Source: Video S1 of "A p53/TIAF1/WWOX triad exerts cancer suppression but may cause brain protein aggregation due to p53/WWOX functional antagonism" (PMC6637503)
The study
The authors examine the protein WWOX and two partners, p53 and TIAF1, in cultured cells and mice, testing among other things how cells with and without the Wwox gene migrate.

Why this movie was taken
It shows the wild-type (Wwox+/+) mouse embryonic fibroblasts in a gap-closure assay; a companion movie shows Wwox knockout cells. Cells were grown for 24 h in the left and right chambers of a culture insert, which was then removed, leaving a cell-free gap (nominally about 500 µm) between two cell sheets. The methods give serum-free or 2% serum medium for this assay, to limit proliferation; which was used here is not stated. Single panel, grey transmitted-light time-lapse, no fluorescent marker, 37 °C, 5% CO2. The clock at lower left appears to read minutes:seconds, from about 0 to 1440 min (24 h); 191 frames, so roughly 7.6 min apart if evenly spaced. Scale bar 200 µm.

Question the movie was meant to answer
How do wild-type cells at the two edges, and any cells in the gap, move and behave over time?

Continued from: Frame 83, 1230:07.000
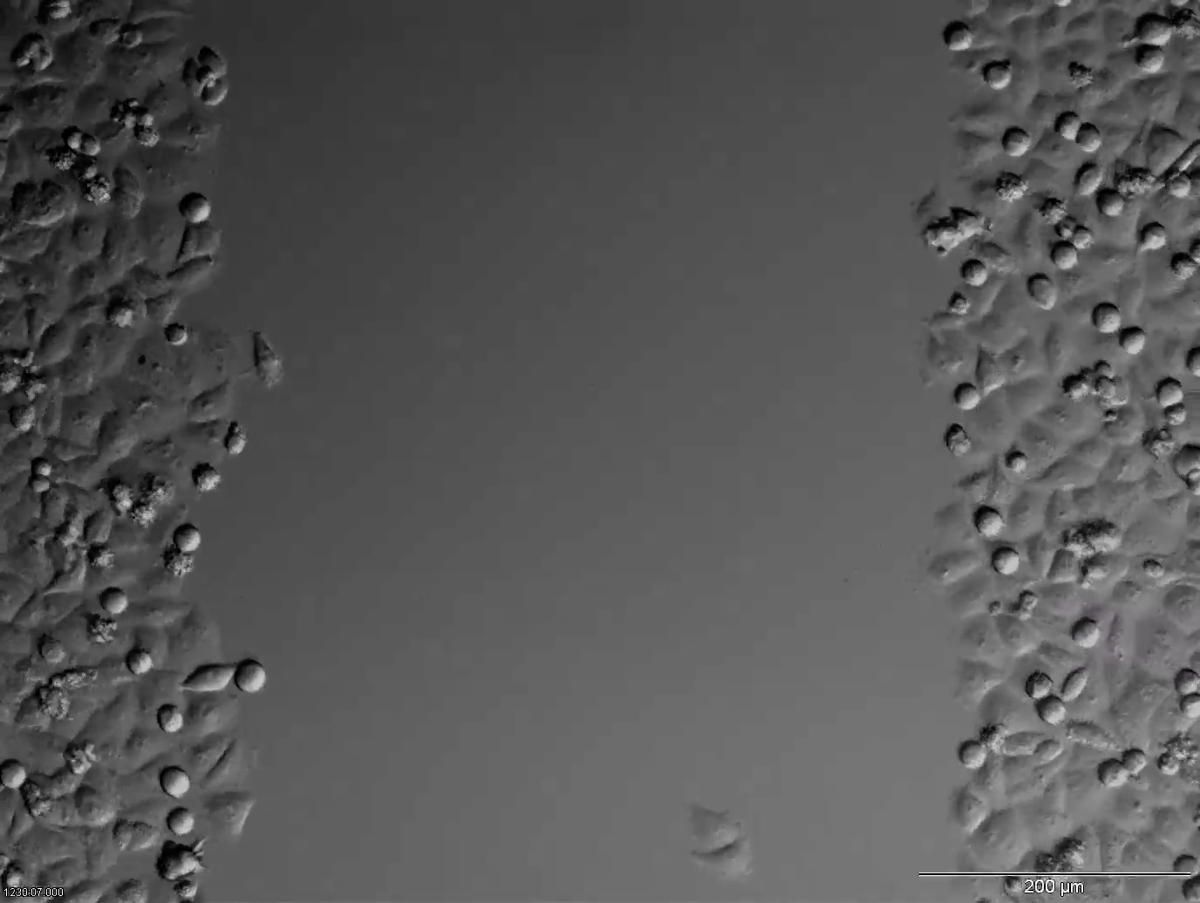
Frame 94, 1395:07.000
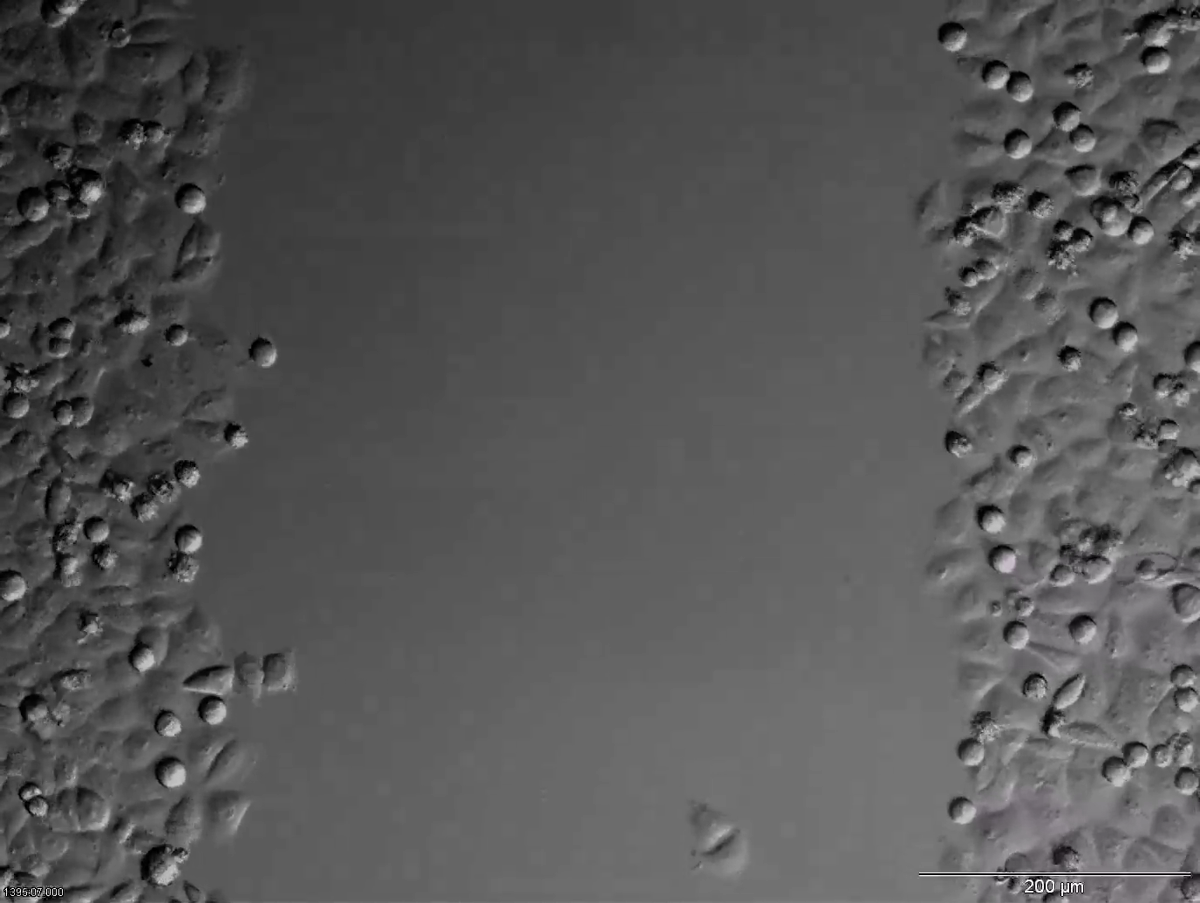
At just over 23 hours, wild-type cells gain edge ground mainly by dividing and re-spreading, and the gap is about 520 µm wide. The round lower-left edge cell stays undivided for just over three hours, then becomes two cells that flatten within about 90 min. This favours a delayed mitosis over simple loss of adhesion. One daughter settles on the gap side, placing the margin about 20 µm farther out without sustained crawling.

The three-way group on the upper left edge flattens into spread cells, making a multipolar division more likely than the apoptotic fragmentation I raised. On the right edge and within that sheet, round cells likewise give way to groups that flatten, so proliferation continues.

The triangular cell midway along the left edge balls up within about 15 min at the end of the interval, possibly entering mitosis, ending its stalled advance. The right-edge clump stretches out a spindle, then contracts again. The free pair reshapes without travelling, so weak migratory drive remains likely alongside neighbour restraint.

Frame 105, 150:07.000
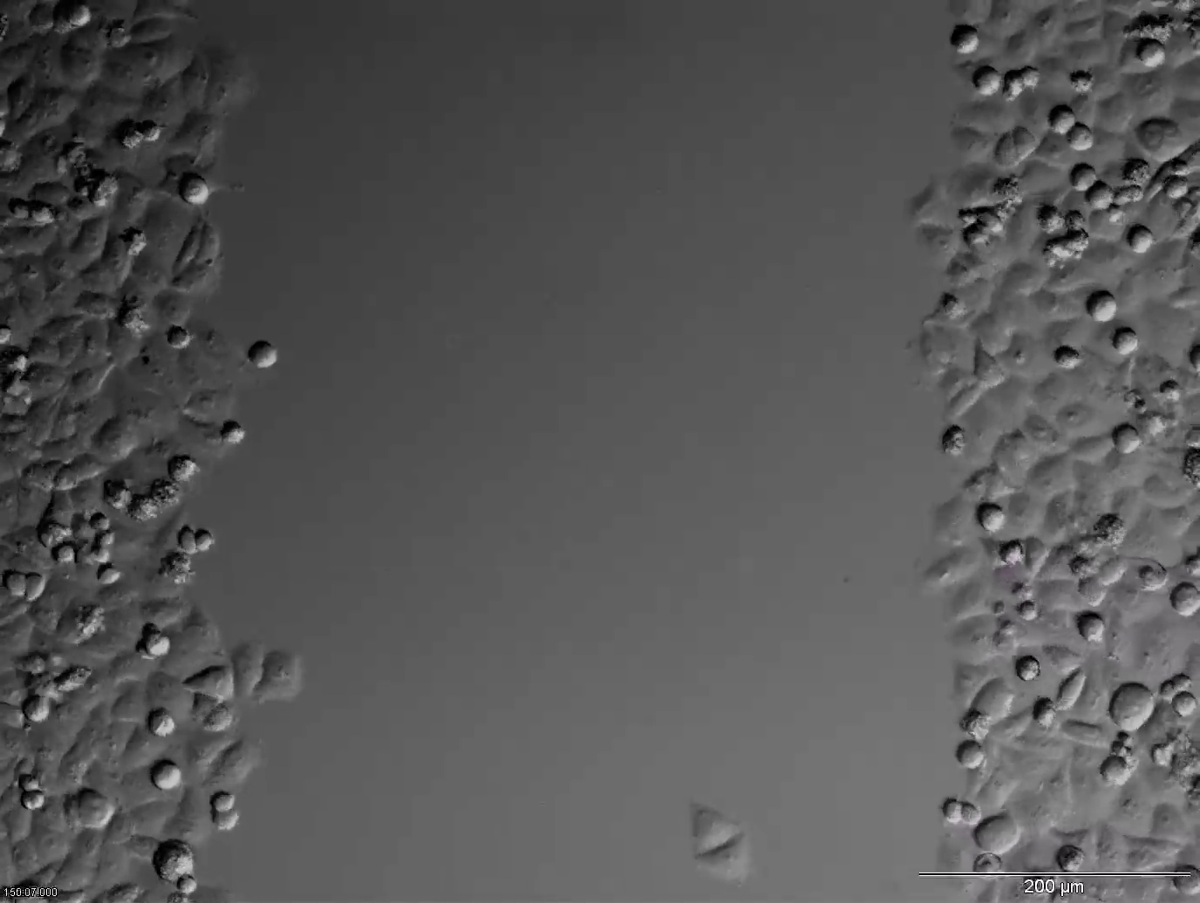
The wild-type sheets keep dividing at their edges while the gap closes only a few micrometres, to about 515 µm. A flat lower-left edge cell rounds up within about 15 min, stays round for over an hour, then becomes two, fitting a normal mitosis that temporarily cost the front its margin. Near the top of the right sheet, a round cell splits early and both daughters flatten within about two hours. Other round cells at both edges become pairs.

The lower-left daughters spread only a few micrometres farther. The former triangular cell stays round and undivided, so its mitosis is unproven. The right-edge clump extends and contracts again, and the free pair reshapes in place. Late in the interval two unusually large flat cells in the right sheet draw in their spread margins within 15–30 min and bulge up, smooth. The shrinking footprint fits rounding better than swelling.

The clock restarts after 1395, but the cells continue directly from there, so at 15 min per frame this is about 26 h.

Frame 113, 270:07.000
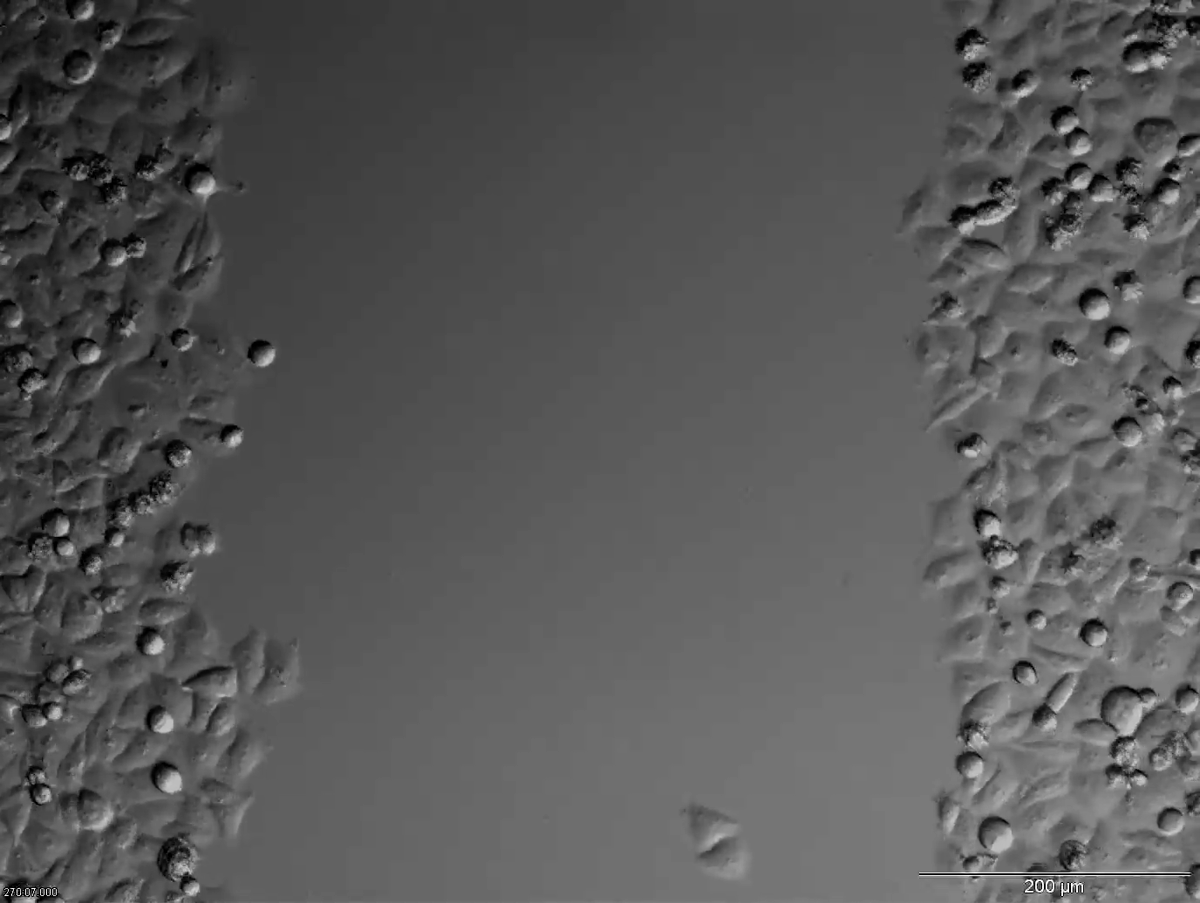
At about 28 h, the wild-type sheets still reshape their edges more than they advance, and the gap is about 510 µm wide. Postmitotic-looking pairs regain adhesion: one at the lower left edge and one at the lower right edge flatten within about an hour, restoring margin rather than starting migration. Midway along the right edge, a spindle-shaped cell extends its tip about 15 µm into the gap in the first hour, then holds it without bringing its body forward. Front adhesion probably outlasts protrusive drive.

Prolonged rounding can end in collapse. A cell at the top of the right edge, round and undivided since the first hour of recording, turns rough and irregular within about 30 min, just after a long-rounded neighbour does the same. Death is likely for both, although contraction can look similar. The former triangular cell has now been round for nearly five hours, so arrested division or lasting loss of adhesion is more likely than ordinary mitosis.

Of the two bulging cells in the right sheet, the lower one becomes more compact and rounder, favouring mitotic rounding, though it has not divided. The other stays large and lobed. The upper right-edge clump stretches into a spindle, then partly shortens again. The free pair still only reshapes.

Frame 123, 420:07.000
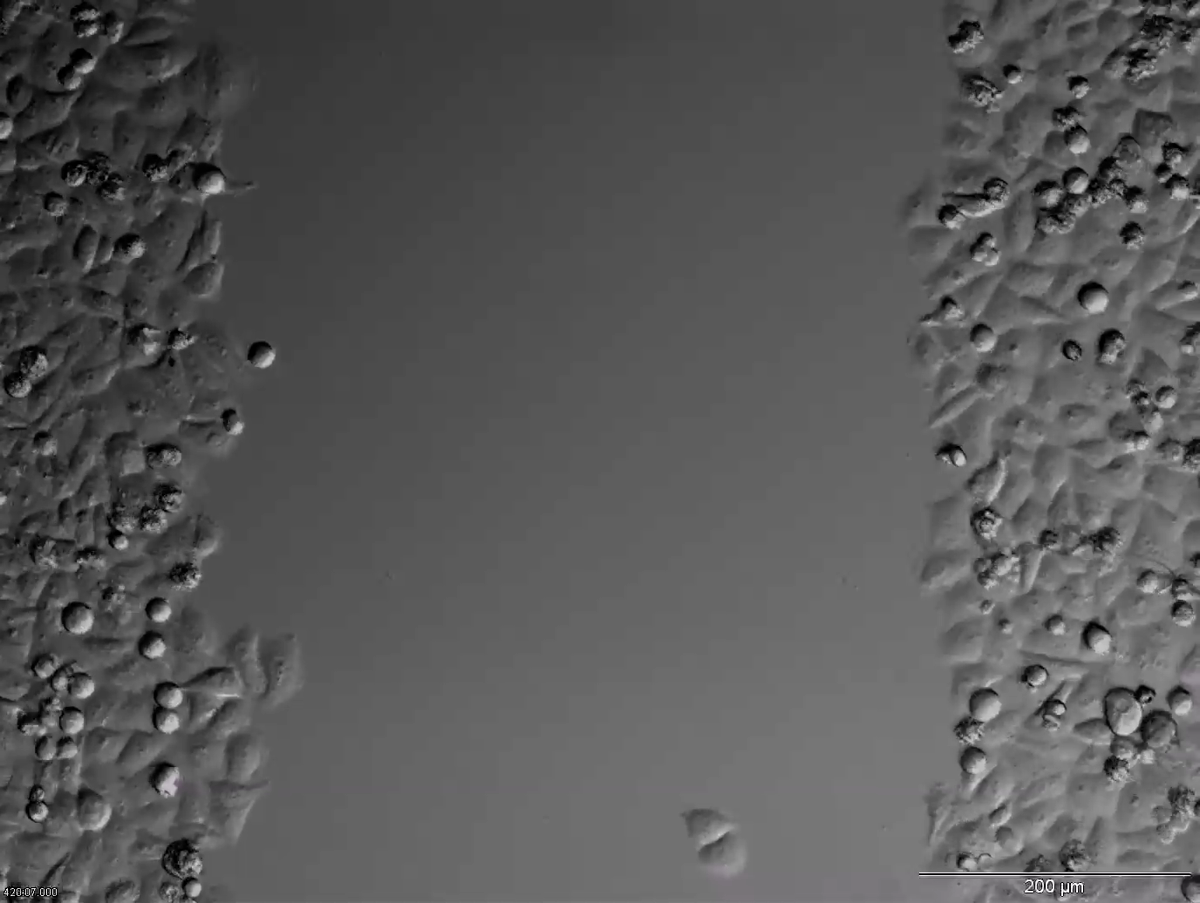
At about 30 h, wild-type fibroblasts at both edges still divide and re-spread with little advance, and the gap is about 505 µm wide. Near the upper right edge, a flat cell rounds up within about 30 min, stays round for about an hour, then becomes a three-lobed cluster, fitting cytokinesis, either multipolar or with blebbing daughters. A nearby flat cell has since rounded. The lower bulging cell, near the right edge, splits into three bodies at once, and all three flatten as separate cells. That confirms mitosis and shows a multipolar division of an oversized cell. Its larger lobed neighbour remains unexplained.

The lobed pair at the left edge flattens into the margin. Farther down, a flat cell rounds up within 15 min beside one that has long been round, and both stay round and undivided for over an hour.

A compact right-edge cell shifts perhaps 10 µm toward the gap without spreading, so local contraction or displacement by neighbours could move it as readily as crawling. The former triangular cell stays round after about seven hours, making ordinary mitosis unlikely. The free pair still barely travels.

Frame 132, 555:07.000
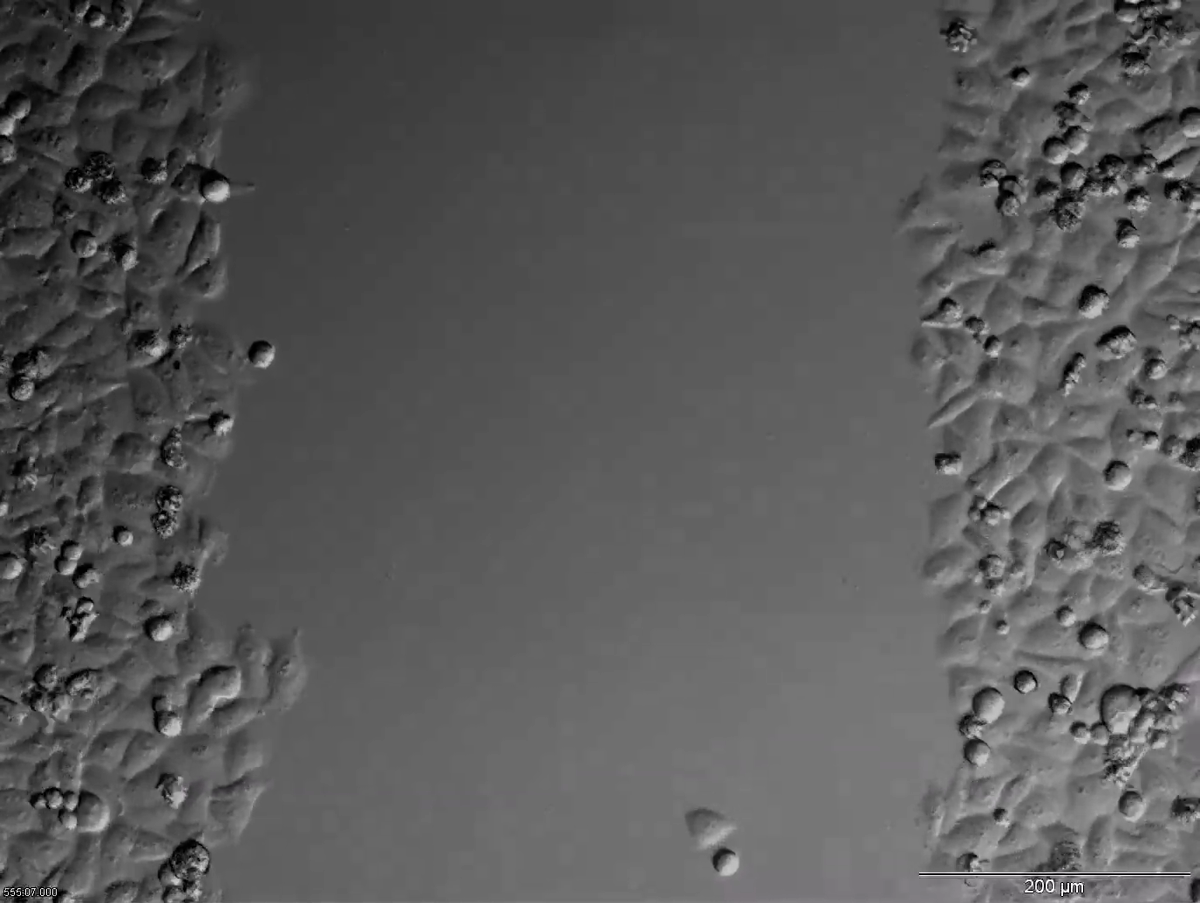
At about 32.5 h, the wild-type sheets still turn adhesion over with little advance, and the gap is about 500 µm wide. The clearest change is in the free pair: the lower cell, spread for most of the recording, balls up within about 15 min and stays round for at least an hour. With no sheet around it, crowding cannot explain this; mitotic entry is likely, though simple detachment is possible until it divides. Its partner stays spread without travelling.

Near the upper right edge, the stretched clump contracts within about 15 min, pulling its gap-side end some 50 µm back into the sheet. The front adhesion probably failed before the rear one under actomyosin tension. The flat cells there hold the margin. The three-lobed cluster beside it draws together into one compact body and starts to flatten, so its cytokinesis may have been incomplete.

Nearby, a smooth round cell gives way to two smaller bodies, fitting division. Deeper in, another turns rough within 15 min and stays so; blebbing during division or death could both explain it. The former triangular cell remains round after about nine hours, so arrest or lasting loss of adhesion stays likelier.

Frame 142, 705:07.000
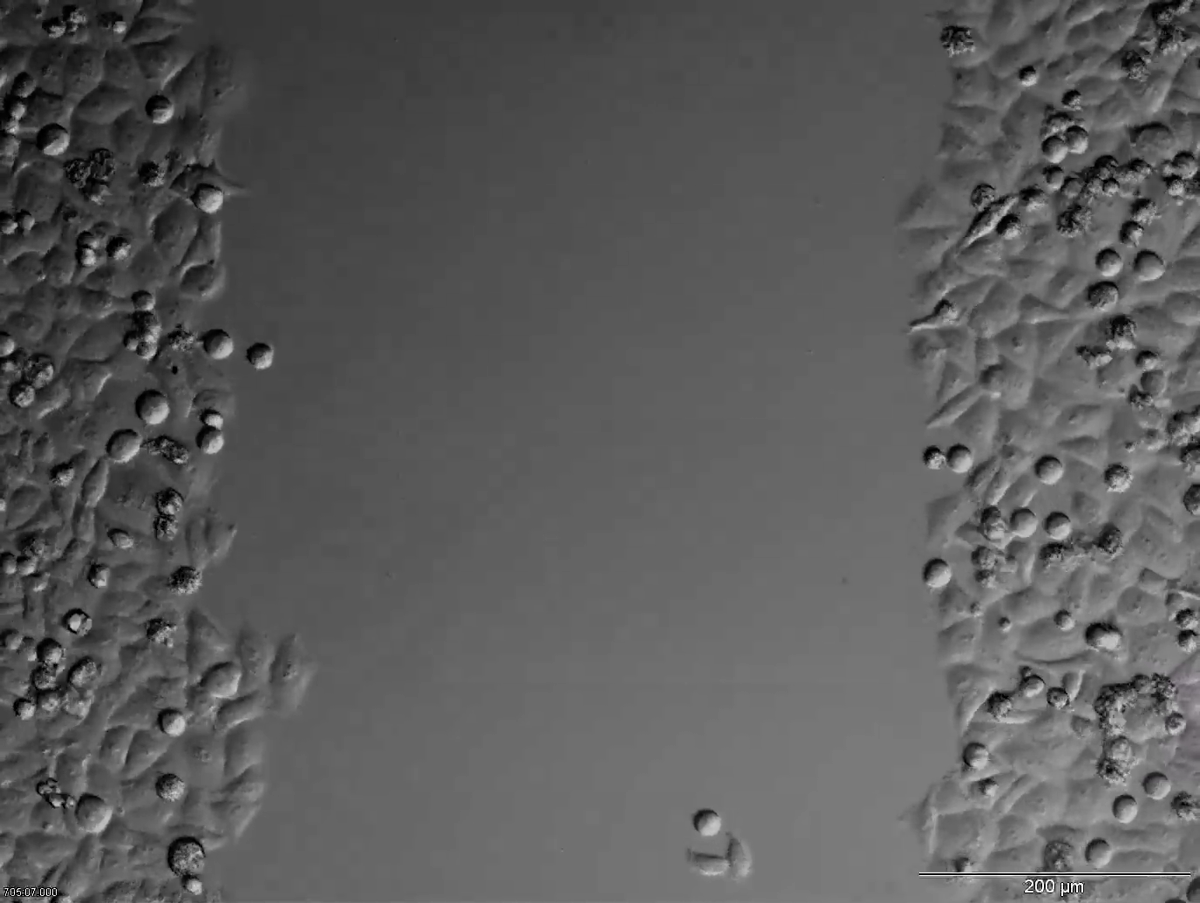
At about 35 h, the free pair shows that these cells can divide without a sheet yet still not migrate. The lower cell becomes two within about an hour, and both daughters flatten over the next hour or so, confirming that its rounding was mitotic. As it divides, its long-spread partner balls up and stays round, probably entering mitosis.

Both sheets also round up more cells than they visibly re-spread, especially midway along the left sheet and lower along the right edge, while the gap holds at about 500 µm. Many are probably mitotic, though one smooth cell in the right sheet turns rough without dividing. When a smooth round cell appears beside the compact right-edge cell, that cell shifts a little under 10 µm toward the gap, favouring displacement over crawling.

Higher on that edge, one cell stretches a process 15-20 µm gapward, then holds it; the contracted clump becomes spindle-shaped again. In the lower right sheet, the large lobed cell, bulging for about eight hours without dividing, loses its smooth outline within about an hour, leaving a rough cluster. Collapse and death seem likely, but contraction is possible.

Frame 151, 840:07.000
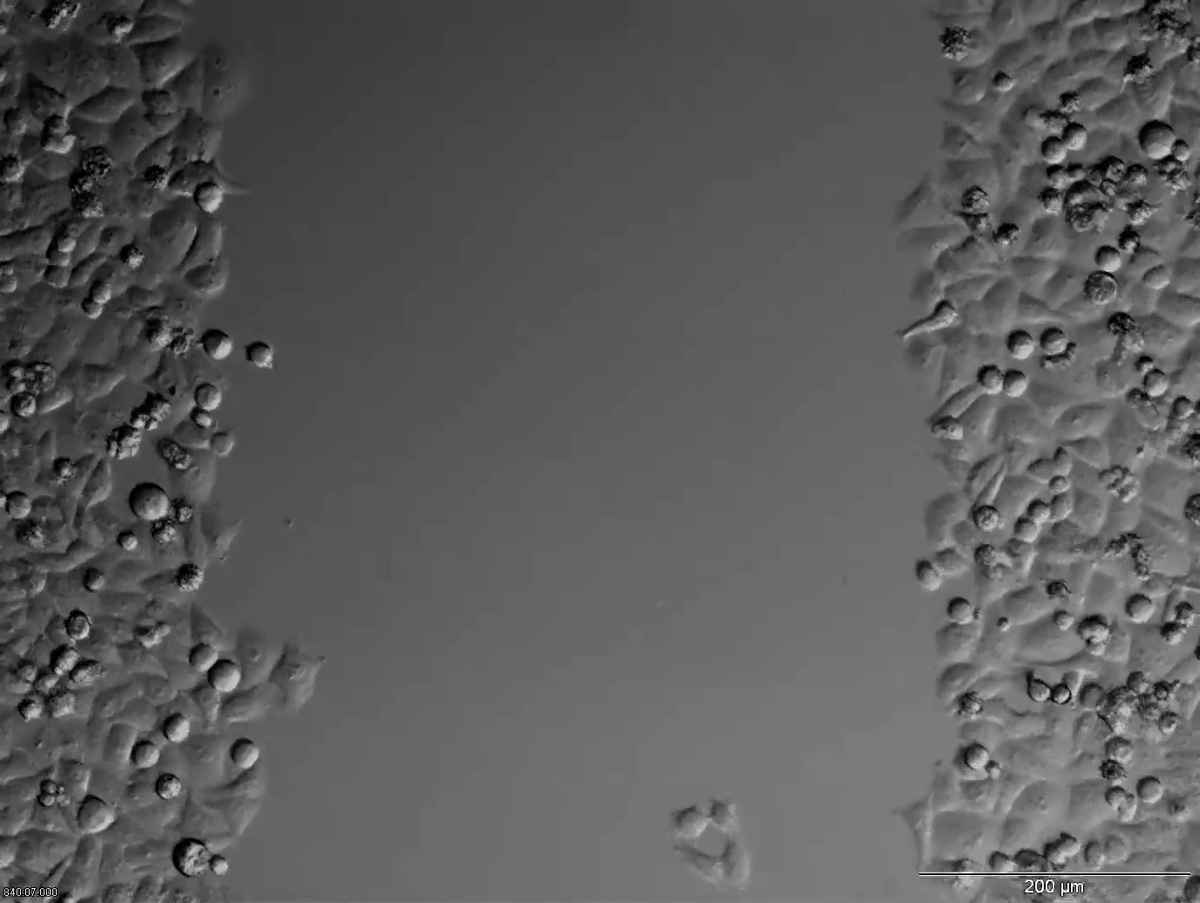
At just over 37 h, the free cells complete a full round of proliferation without beginning to migrate. The partner that had balled up becomes two within about 30 min, and both daughters flatten over roughly the next hour, confirming mitosis. The original two are now a loose ring of four that has reshaped and spread but barely travelled.

Both sheets keep dividing too, with the gap about 495 µm wide. Lower along the right edge and just behind it, four round cells become pairs within roughly the same 30 min, and several daughters then re-spread. This largely settles my uncertainty about those cells; the close timing could be chance or a shared cue. New rounding on both sides, including one cell at the lower left margin, offsets that regained adhesion. Midway along the left sheet, two round cells become rough and lobed, leaving blebbing division or death open.

The upper right spindle contracts again within about 30 min. The former triangular cell, round for about 14 h, still has not divided.

